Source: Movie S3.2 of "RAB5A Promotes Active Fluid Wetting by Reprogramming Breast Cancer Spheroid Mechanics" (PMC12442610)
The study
The authors make spheroids, usually about 250 cells each at seeding, from MCF10.DCIS.com human breast carcinoma cells, place them on coated surfaces and film them. They compare empty-vector control cells (EV) with cells expressing the endosomal protein RAB5A under doxycycline control.

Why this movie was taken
It tests the role of the spacing between adhesion sites. The glass carries a hexagonal array of gold nanoparticles bearing cyclic RGD peptide, which integrins bind; the gaps are coated with cell-repellent PEG. Brightfield, no fluorescent marker. Four panels: EV left, RAB5A right; top row 60 nm spacing (about 64 nm in the text), bottom row 80 nm. The blue line is not explained in the movie legend; it is probably the track of the aggregate's centre of mass. The printed clock runs from 0 to 48 h over 49 frames, so about 1 h apart. Scale bar 100 µm.

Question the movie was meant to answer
Does the spacing of adhesive ligands affect the shape, position and cohesion of control and RAB5A-expressing spheroids over time?

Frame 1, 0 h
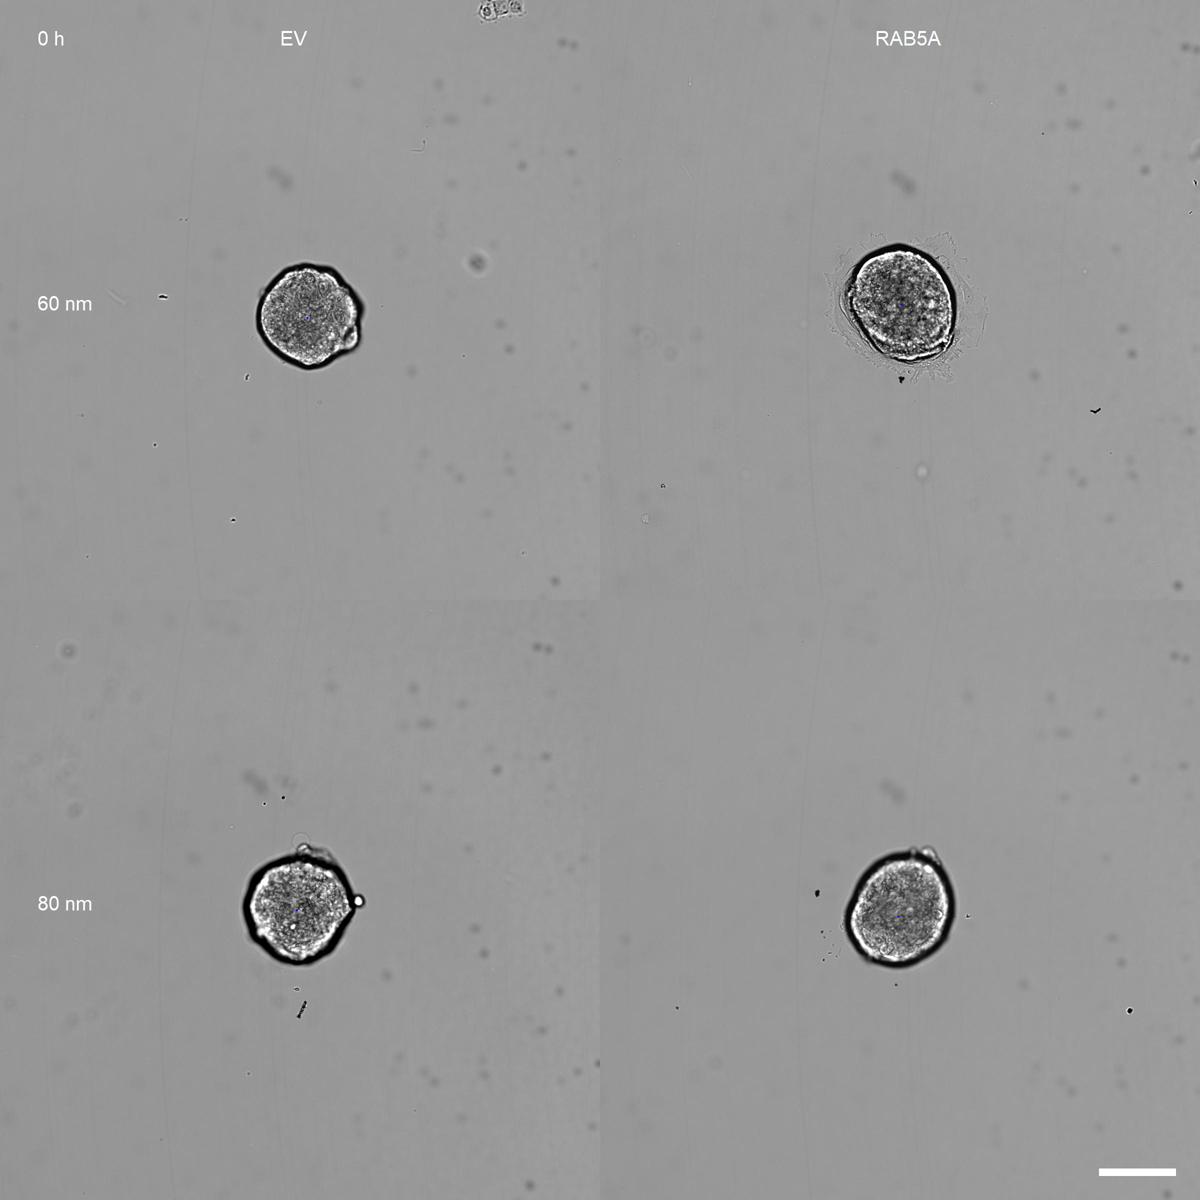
Each spheroid is a ball of carcinoma cells held together by cell-cell adhesion and cortical tension, which round it up much as surface tension rounds a droplet. Attachment to the glass opposes this: integrins bind the RGD on each gold particle, and if enough of them cluster, they recruit talin and build focal adhesions that let actin-driven lamellipodia pull cells outward. In other cells, adhesion falls sharply once RGD particles sit more than about 60 nm apart (PMC2612657), so the two spacings test cells around and beyond that limit. RAB5A drives early endosome traffic, including that of integrins and cadherins, and in packed monolayers of this same carcinoma line raising it restarts collective motion (PMC10156599). The experiment asks whether that advantage depends on ligand spacing.

At the start, cohesion dominates in both EV spheroids and in RAB5A at 80 nm: they are compact, about 140 µm across, with the thick dark refractile edge of a tall, steep-sided body and, at most, small cells or blebs at the margin. RAB5A at 60 nm has already engaged the surface, since its basal cells extend a thin, frilled lamellar skirt nearly all the way round while the body stays round. Faster adhesion is the likely reason, though one spheroid and an unknown settling time before filming leave that open.

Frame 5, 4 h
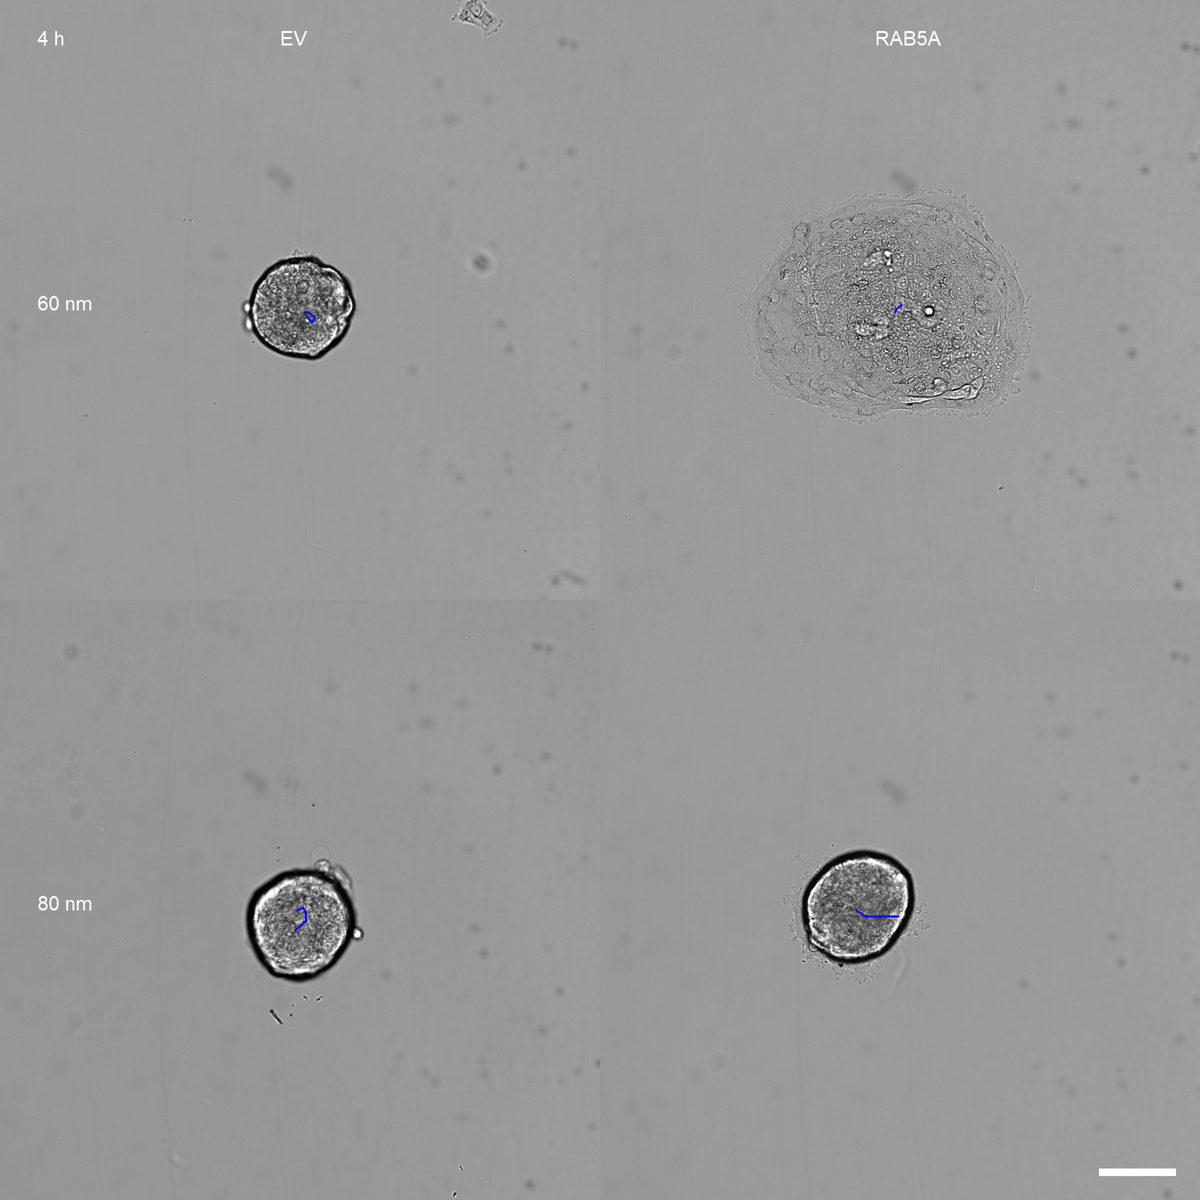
The RAB5A spheroid at 60 nm has wet the surface: adhesion has overcome cohesion, and the ball has flattened into a sheet. Its skirt widens by 1 h and the steep dark edge is gone by 2 h; by 4 h the sheet spans about 370 by 300 µm with a continuous, ruffled margin. Cells spread together rather than scattering, and their near-stationary centre indicates outward pull on all sides. RAB5A probably speeds integrin recycling and cell rearrangement, but neither is visible here.

At 80 nm, RAB5A cells extend fine protrusions, first on the side toward which the spheroid then moves about 55 µm, still round. Adhesion there is probably enough for traction but not for spreading, though passive drift could contribute.

Both EV spheroids stay compact and wander little. A small clump of cells about 450 µm from EV at 60 nm does flatten; whether it came from this spheroid is unknown, but if these are control cells, the surface supports their adhesion, and cohesion or weak basal engagement probably restrains the spheroid.

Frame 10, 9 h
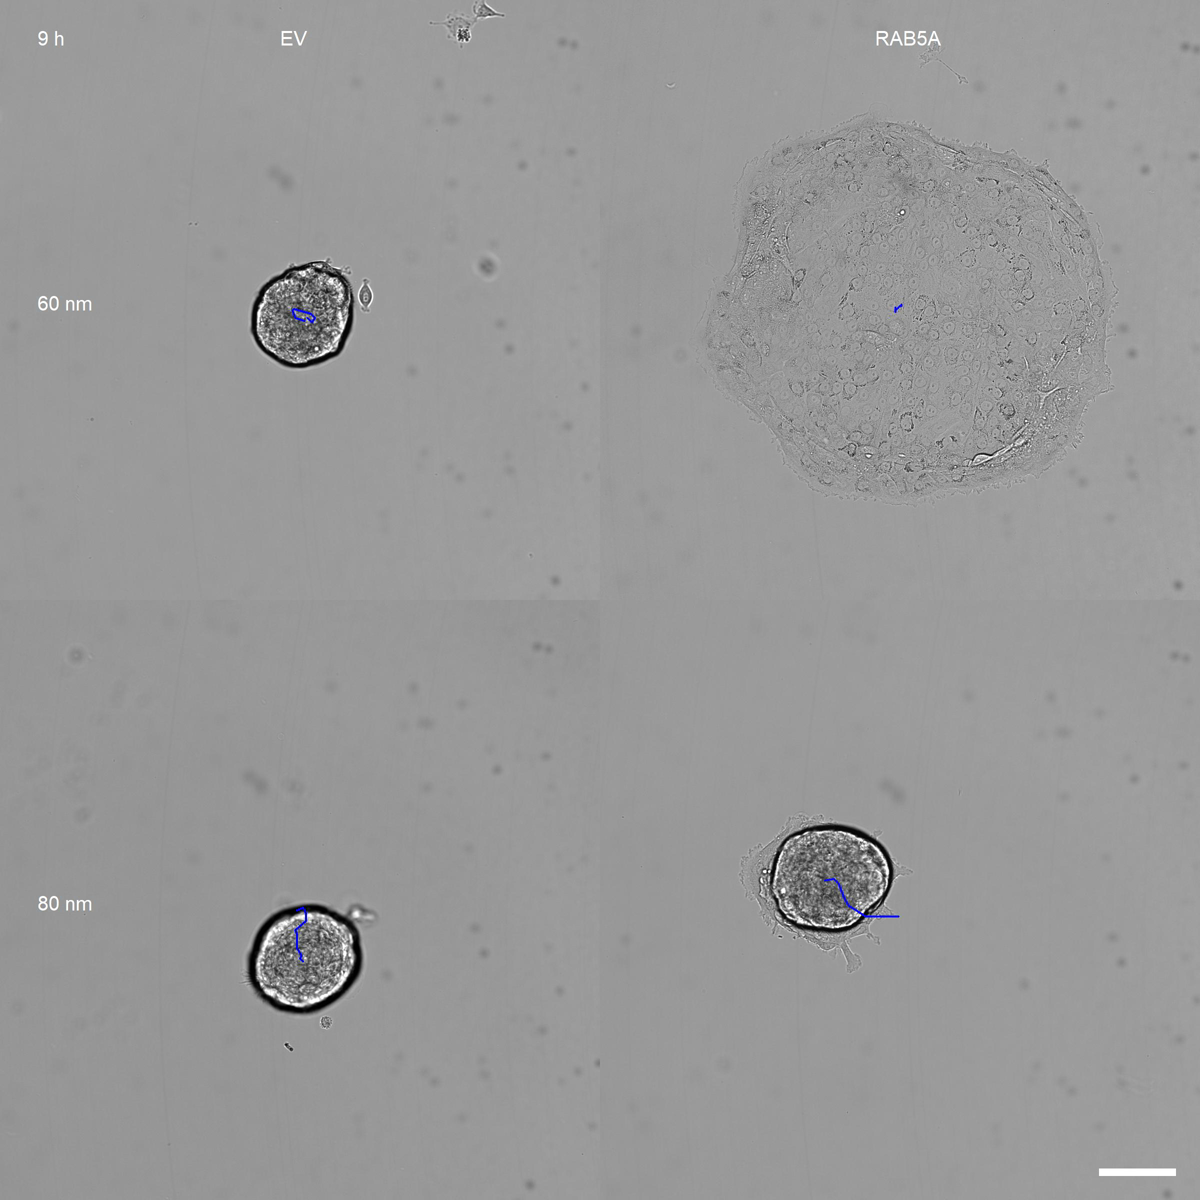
The RAB5A aggregate at 60 nm keeps wetting the glass and is thinning toward a monolayer. Its sheet grows to 530 by 500 µm while its centre shifts by only about 25 µm, because one side advances faster; the last bright central clumps vanish and individual nuclei become readable. An area gain of roughly 2.4-fold in 5 h is too fast for division alone, so cells are probably flattening and dropping from upper layers into the basal one. The ruffled margin stays continuous, so cell-cell junctions are evidently holding while neighbours rearrange.

At 80 nm, RAB5A cells now build a real lamella, broadest at the front of a spheroid that moves another 50 µm or so. This favours active traction over drift, yet the body remains tall.

Both EV spheroids remain round. At 80 nm, EV shifts about 45 µm without an obvious lamella, so displacement alone does not prove crawling. At 60 nm, one cell leaves the EV margin and elongates on the glass while the spheroid stays cohesive.

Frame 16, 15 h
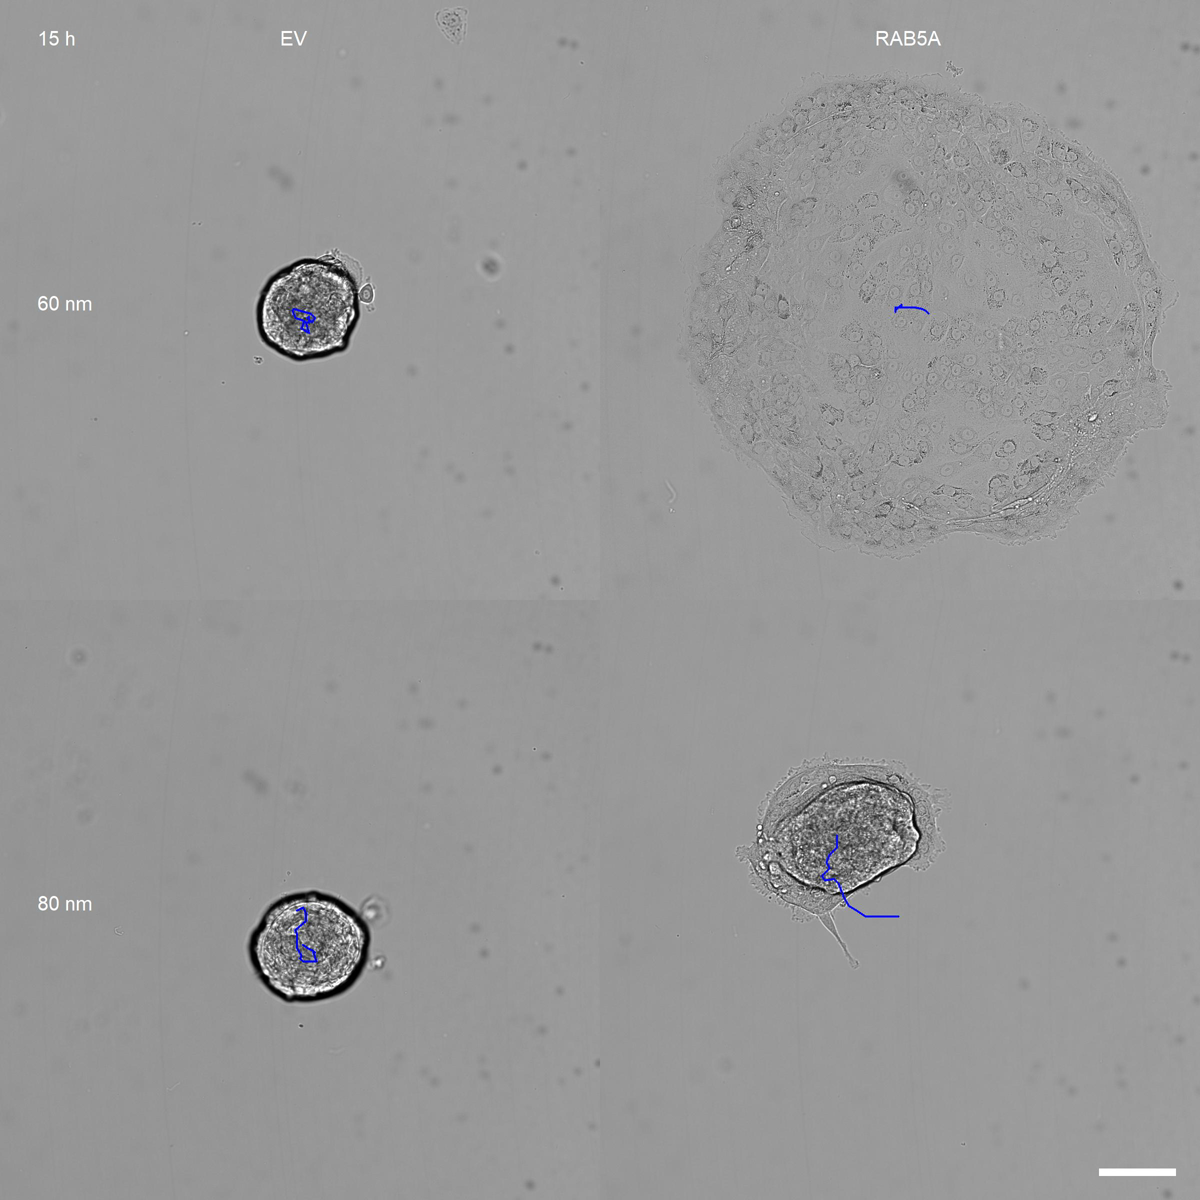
The 80 nm RAB5A spheroid has begun wetting the surface: its cells build a lamella almost all round, giving a footprint of about 265 by 210 µm, and the thinning dark edge suggests the body is lowering. My earlier suggestion that 80 nm supports traction but not spreading was premature; wider spacing seems to delay spreading rather than prevent it. After about 12 h the broadest lamella shifts to a new side, and the centre, which moves roughly 60 µm over the interval, follows it. On the opposite side a protrusion is drawn into a long tail whose tip hardly moves, so it is probably held by adhesions.

At 60 nm, the RAB5A sheet keeps expanding, to about 620 by 625 µm, but edge advance falls from nearly 20 to about 8 µm/h. Probably few upper-layer cells remain to supply it. Uneven edge advance shifts its centre another 20 µm or so without breaking the sheet.

EV spheroids remain compact; at 60 nm only a small local lamella forms, so cohesion still prevails.

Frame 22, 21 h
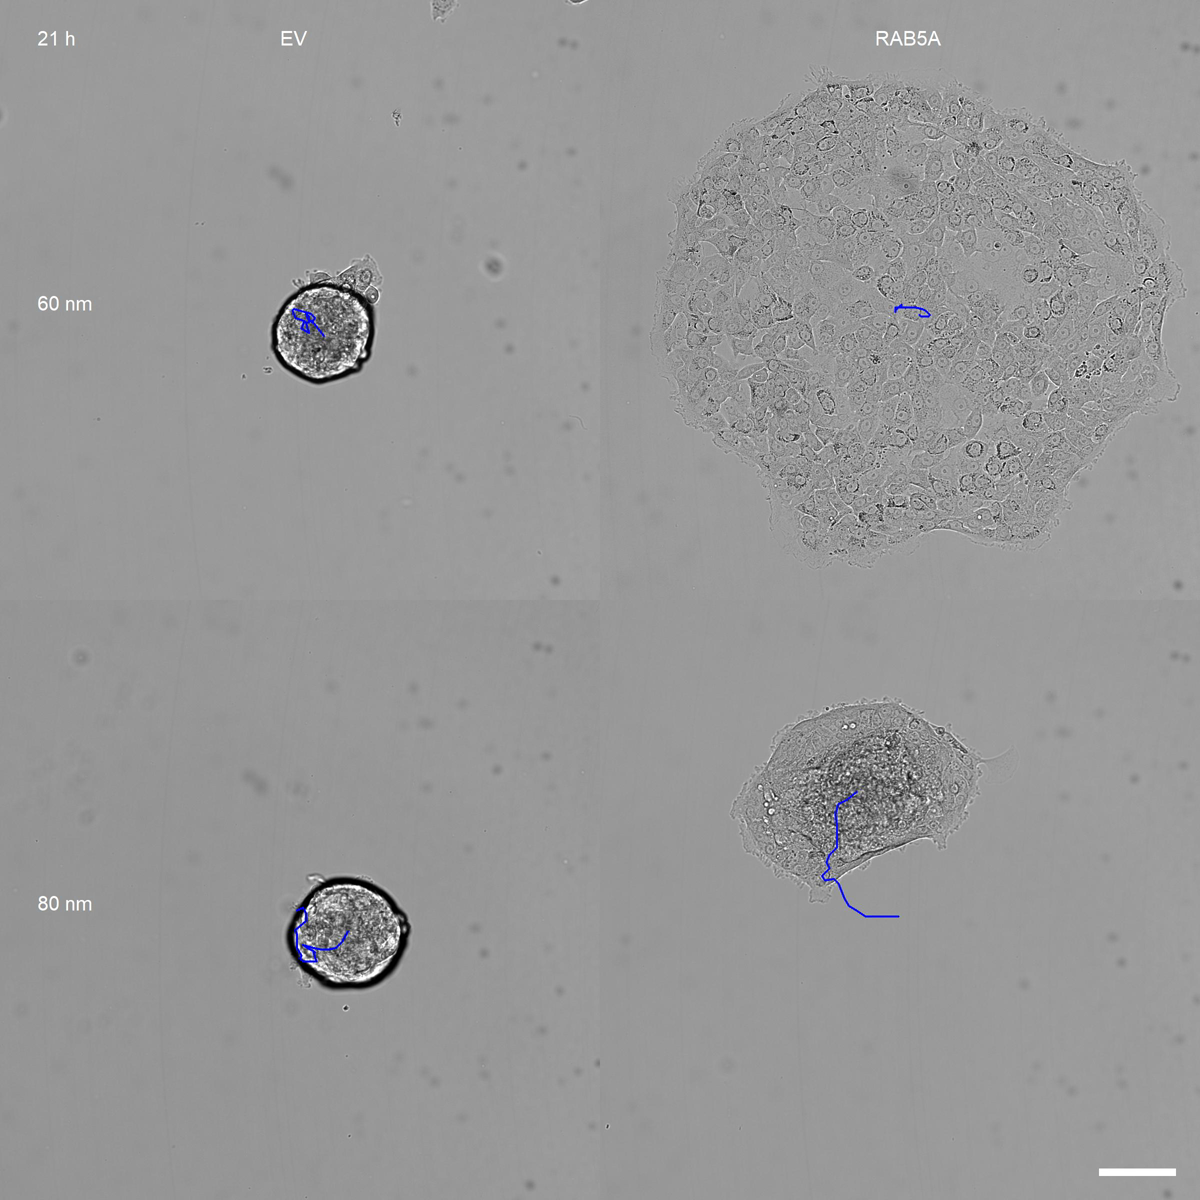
Wetting at 80 nm RGD spacing is now well advanced: RAB5A cells spread the footprint from about 265 by 210 to 330 by 265 µm, and the steep dark edge gives way to a low, granular mound inside a continuous lamella. Upper cells are probably feeding the sheet, but far more slowly than they did at 60 nm, as expected if sparse ligands slow adhesion maturation. The long tail shortens to a stub while the centre moves another 65 µm or so away from it, suggesting its adhesions released.

At 60 nm the RAB5A sheet nears its limit, widening only to about 690 by 635 µm. Its margin now alternates protruding corners with straight or concave stretches, probably actin cables under tension between advancing groups, yet no cells scatter.

Both EV spheroids stay round. At 60 nm a few marginal cells flatten into a patch, but the spheroid shifts away from it, so they are not towing it. EV at 80 nm moves about 55 µm with only fine marginal protrusions.

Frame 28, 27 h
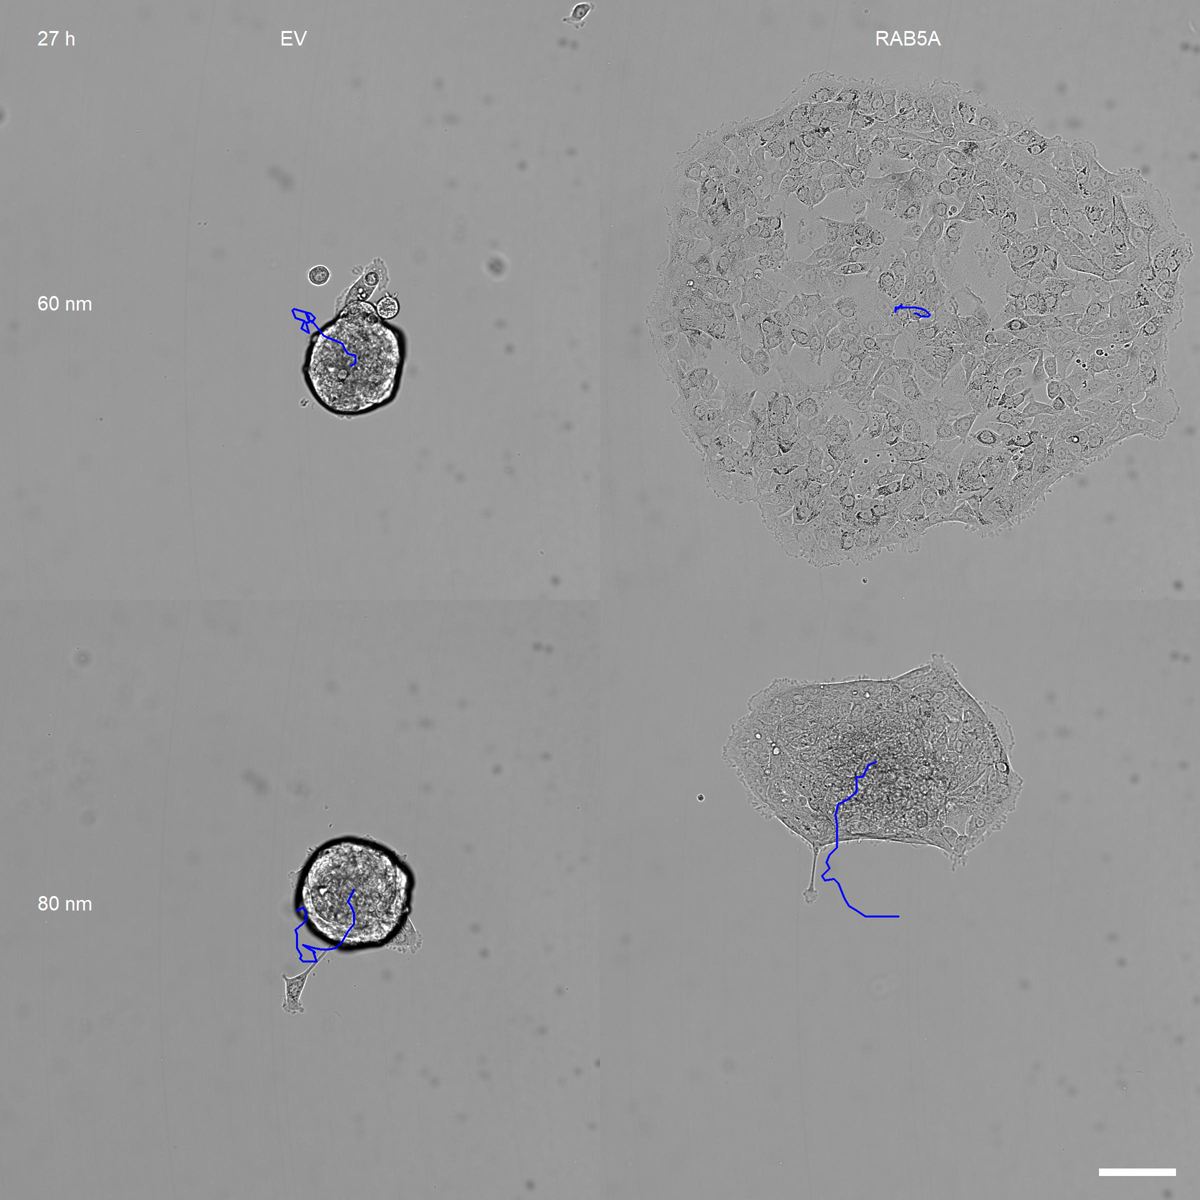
Cohesion still holds both EV spheroids round, but single control cells can now be seen gripping the surface at either spacing. At 80 nm, one EV cell crawls out from about 22 h and flattens, staying joined by a thin process, and a small lamella later appears on another side. Sparse RGD does not stop control cells adhering here, although it may still limit how the whole body spreads. Both EV bodies shift about 50 µm away from their flattened cells, so these do not tow them. Two rounded cells lie by EV at 60 nm; one left the body at about 22 h and has stayed round since about 24 h, probably weakly attached rather than dividing.

At 80 nm, RAB5A cells keep wetting, to about 390 by 280 µm, and the central mound thins. After the first tail let go, the broad lamellar foot beside its base took hold about 100 µm away from the old anchorage. As the rear retracts, that foot is drawn into a second tail whose tip hardly moves, so the aggregate renews its rear attachment.

At 60 nm the RAB5A sheet has nearly plateaued. Smooth areas between its cells have widened; faint nuclei within several of them mark these as very thin cells, and the margin remains continuous.

